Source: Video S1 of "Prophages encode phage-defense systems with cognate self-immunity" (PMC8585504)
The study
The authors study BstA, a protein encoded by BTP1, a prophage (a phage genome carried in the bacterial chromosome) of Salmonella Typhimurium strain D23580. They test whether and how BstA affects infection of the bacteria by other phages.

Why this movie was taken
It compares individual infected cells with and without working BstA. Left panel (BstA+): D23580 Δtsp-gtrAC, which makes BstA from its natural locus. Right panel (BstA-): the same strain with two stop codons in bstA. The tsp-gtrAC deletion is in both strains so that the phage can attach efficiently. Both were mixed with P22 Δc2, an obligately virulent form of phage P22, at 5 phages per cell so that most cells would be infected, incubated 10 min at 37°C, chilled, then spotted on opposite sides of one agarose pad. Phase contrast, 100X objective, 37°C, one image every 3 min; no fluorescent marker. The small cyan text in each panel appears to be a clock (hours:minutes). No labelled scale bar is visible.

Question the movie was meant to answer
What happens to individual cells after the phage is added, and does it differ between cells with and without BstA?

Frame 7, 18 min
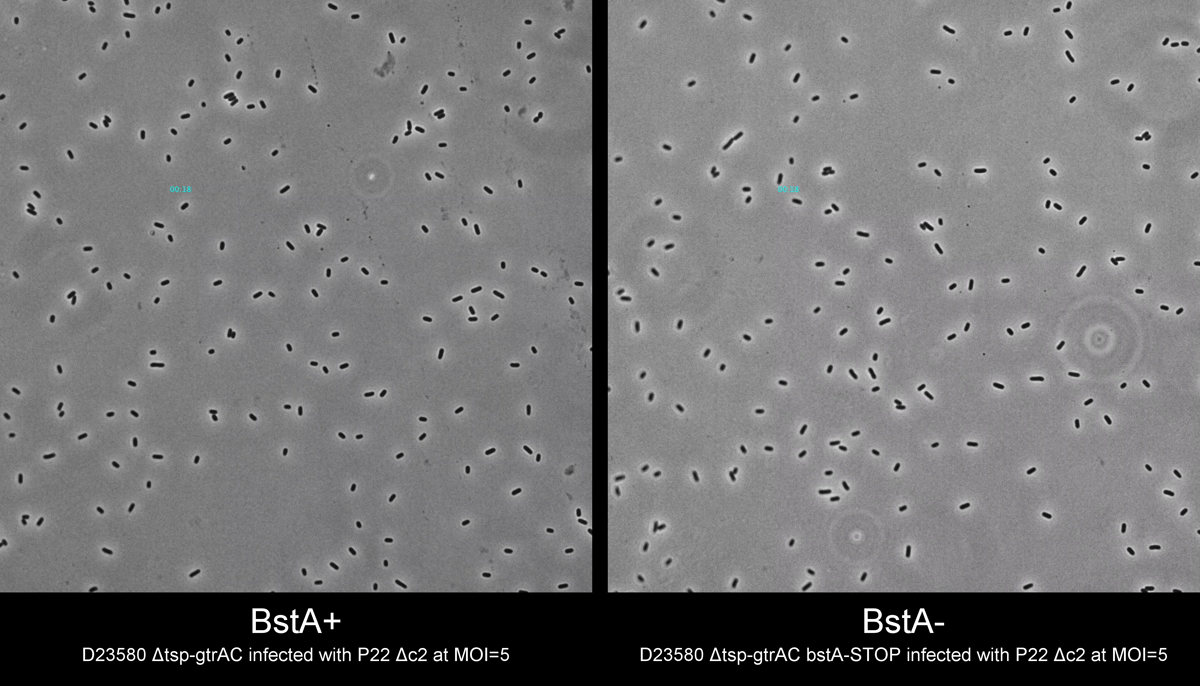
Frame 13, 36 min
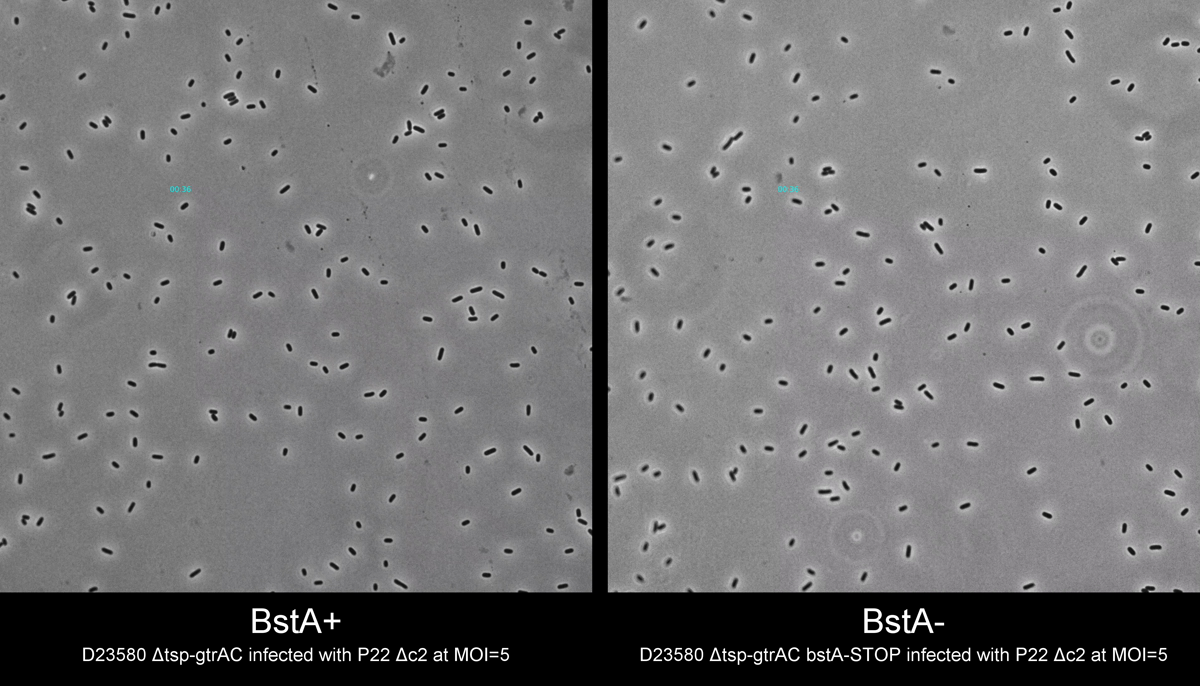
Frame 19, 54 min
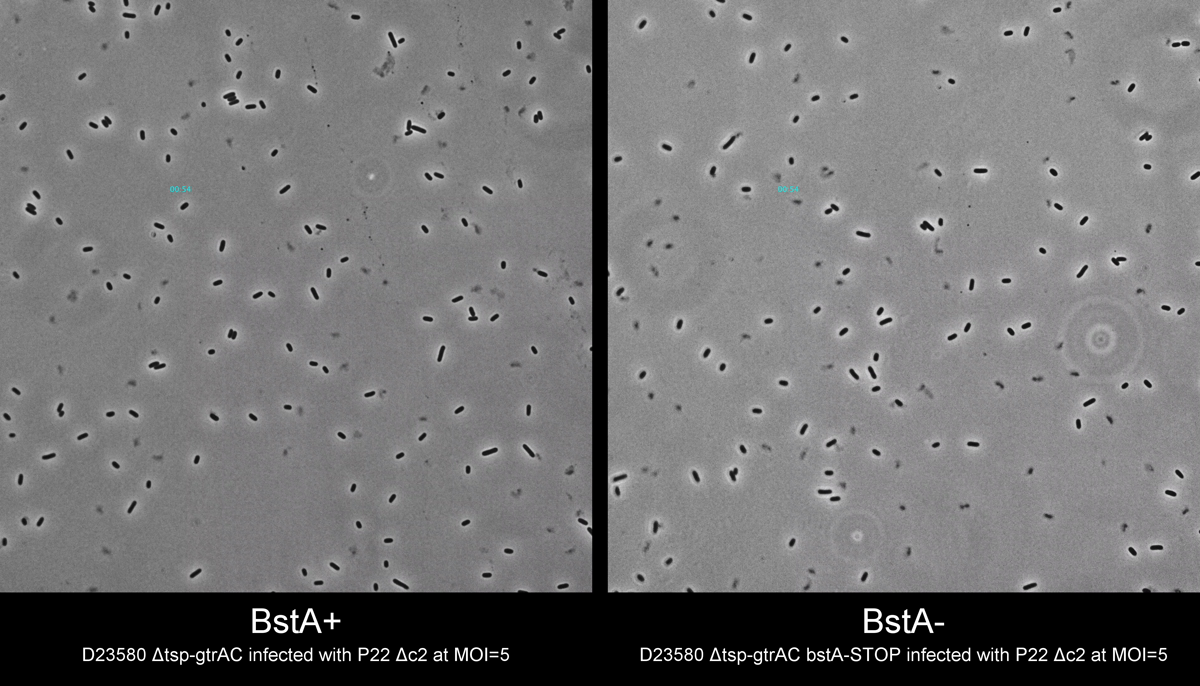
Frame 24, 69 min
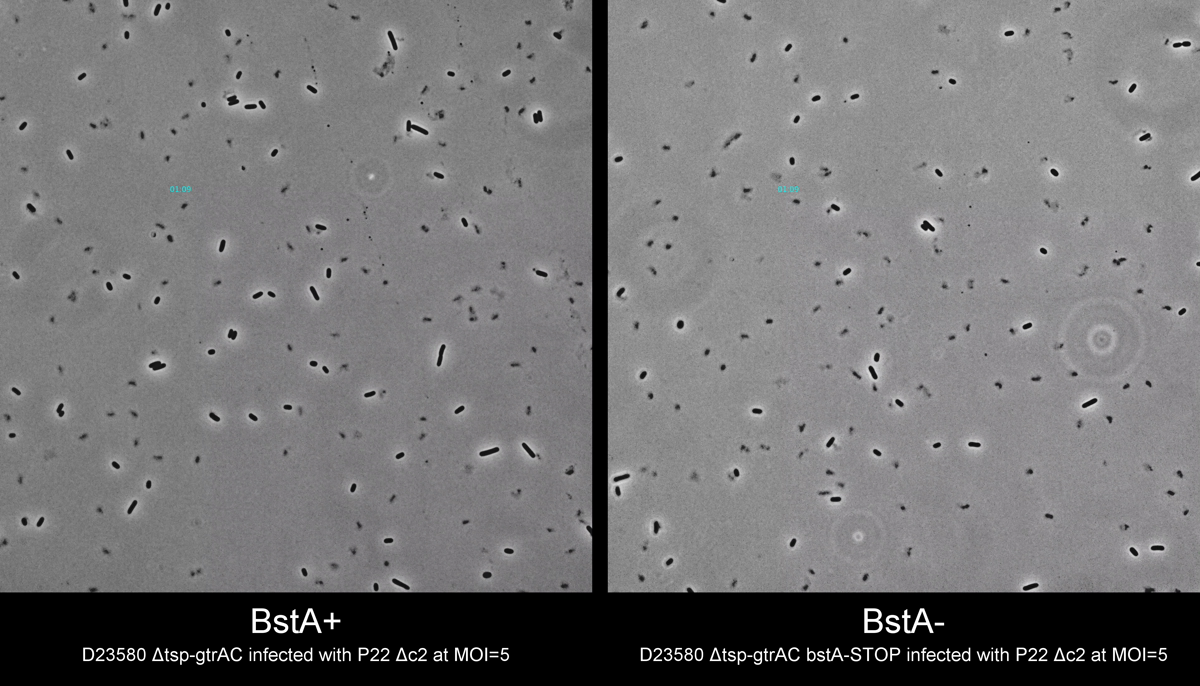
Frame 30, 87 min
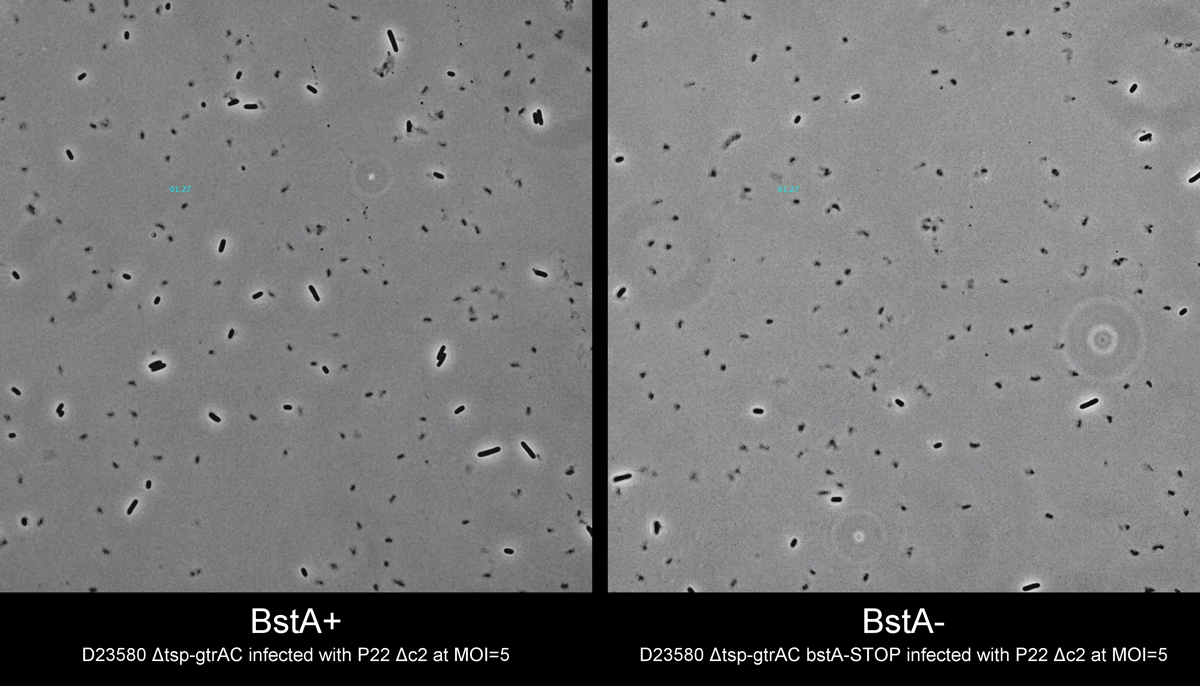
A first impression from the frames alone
A cell rounds into a dense sphere just before it empties. Seen: this isolated rod is rod-shaped at 45 min, a compact phase-dark sphere at 48 min, and a small remnant at 51 min. Most neighbours go straight from rod to ghost between sampled frames. Inference: the wall was cut while the membranes still held the cytoplasm, so lysis had at least two separable steps. Established: in phage lambda, cells whose wall is degraded but whose outer membrane is not disrupted by spanins become spherical. The sphere may be a brief normal stage that 3 min sampling usually misses, or an unusual cell with slow outer membrane failure. A rod tipping on end could look round, but its disappearance in the next frame makes a lysis stage more likely.

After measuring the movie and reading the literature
Some phage-killed Salmonella round up just before bursting
In one movie, 6 of 229 Salmonella cells dying from phage P22 were caught as a dark, rounded body in the last picture before they emptied, 4 of 123 with the defence protein BstA and 2 of 106 without; the same change is already reported for E. coli killed by other phages.

When a phage finishes growing inside a Gram-negative cell it must break three layers: inner membrane, wall and outer membrane. The first reader saw one P22-infected Salmonella rod become a dark sphere before emptying, and suggested the wall had gone before the last barrier. No membrane or wall marker, lysis mutant or fast imaging exists here, so that cause stays untested.

The event itself is real. The rod goes from a length/width of 2.43 to 1.10 in one 3 min step, widens from 4.3 to 7.4 pixels, stays very dark, and is a remnant in the next frame. A rod tipped on end would look no wider than a rod. Neighbours are sharp and still.

It is uncommon but not unique. Six single rods widen and shorten in their last dense frame, out of 229 clear lysis events: 4 of 123 with BstA, 2 of 106 without. Two are near-round, four prolate, and one of these is borderline. A slightly looser cut gives seven. Among 4,958 earlier cell-frames the test fired five times, on sister cells sliding together or overlapping ghosts. No BstA difference was detected (p = 0.69), with little power.

The best reading is a brief wall-loss step in lysis. If all cells pass through it, 2.6% at 3 min sampling implies about 5 s. But 223 of 229 cells were not seen rounded, and a minority route fits equally well. In lambda the inner membrane already leaks about 10 s before shape changes, so the outer membrane alone may hold the contents. The ghosts of all six lie within 29 degrees of the former rod axis, as ordinary ghosts mostly do, a caution against complete wall loss.

The other movies showed no clear case in 3 opened, but they hold few lysis events or are too coarse.

The source paper uses lysis as an endpoint; in the text passages, Figure 4 and Figure S3 that I examined, rounding is not described or plotted. The kind of event is known: in E. coli, 21 of 103 T4 and 106 of 118 T7 lysis events follow a change to a spherical form (PMC8289217). Lambda mostly bursts as a rod, and its spanin mutants end as spheres (PMC10865782). I found no report for P22 in Salmonella, so what remains is a new phage and host for a known event. One frame per second would show whether all cells or a minority round up.

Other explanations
1. Rod tipping on end: about 2%. It would be about 4.3 px wide; the round form is 7.4 px.
2. Focus, drift or display artefact: about 1%. Neighbours in the same frame are sharp, drift below 0.6 px.
3. Two touching or dividing cells: excluded by eye for the six; it explains the other round candidates and most null hits.
4. Lysis from without or osmotic shock from the cold PBS step: about 5%. The six events fall at 48 to 96 min, not early, which argues against it; no uninfected control on the pad was available.
5. Other or unknown: about 7%.
Within the best explanation: a minority route (weak spanin action, or wall cut evenly) is at least as likely as a stage all cells pass. T4 gives 20% and T7 90% spherical before lysis, so either is plausible.
A BstA effect is not supported: 4/123 versus 2/106, p = 0.69, with low power.

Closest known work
PMC8289217 (opened), nearest: phase-contrast time-lapse of E. coli with T4 or T7; rods change to a spherical form, most commonly a prolate sphere, just before explosive lysis in 21/103 (T4) and 106/118 (T7). Same event and appearance. What is left as new is only the pair, P22 in Salmonella, and a rate of capture with and without BstA. It also cites Berry et al. for lambda (mainly lysing as rods) against a pinholin-SAR hybrid (mainly after rounding).
PMC10865782 (opened): lambda mostly bursts at a pole as a rod; spanin mutants end as spheres bounded by the intact outer membrane; a secreted endolysin gives uniform shortening and widening, which resembles these six cells. Differs in phage, host and use of mutants.
PMC4834629 (abstract only): P. aeruginosa explosive lysis needing a prophage endolysin; its rounding stage is as cited in PMC8289217.
PMC5322425 (opened, keywords only): BTP1 induction; no passage on rounding found.
Searches for P22 rounding found none.

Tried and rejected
Round-object search gave 20 hits; most were side-by-side sister cells. Looser widening (ratio 1.10 to 1.17) gave 17 more cells, not counted: the eight most widened were enlarged and look like rods, the other nine were not viewed. Apparent volume rise of 12 to 90% was rejected as evidence of swelling: pixels are coarse and cells under agarose may be flattened; projected area rose only 0 to 22%. Strain difference rejected. The shape measure was not run on the other movies. The literature search covers only the openly licensed part of PubMed Central.

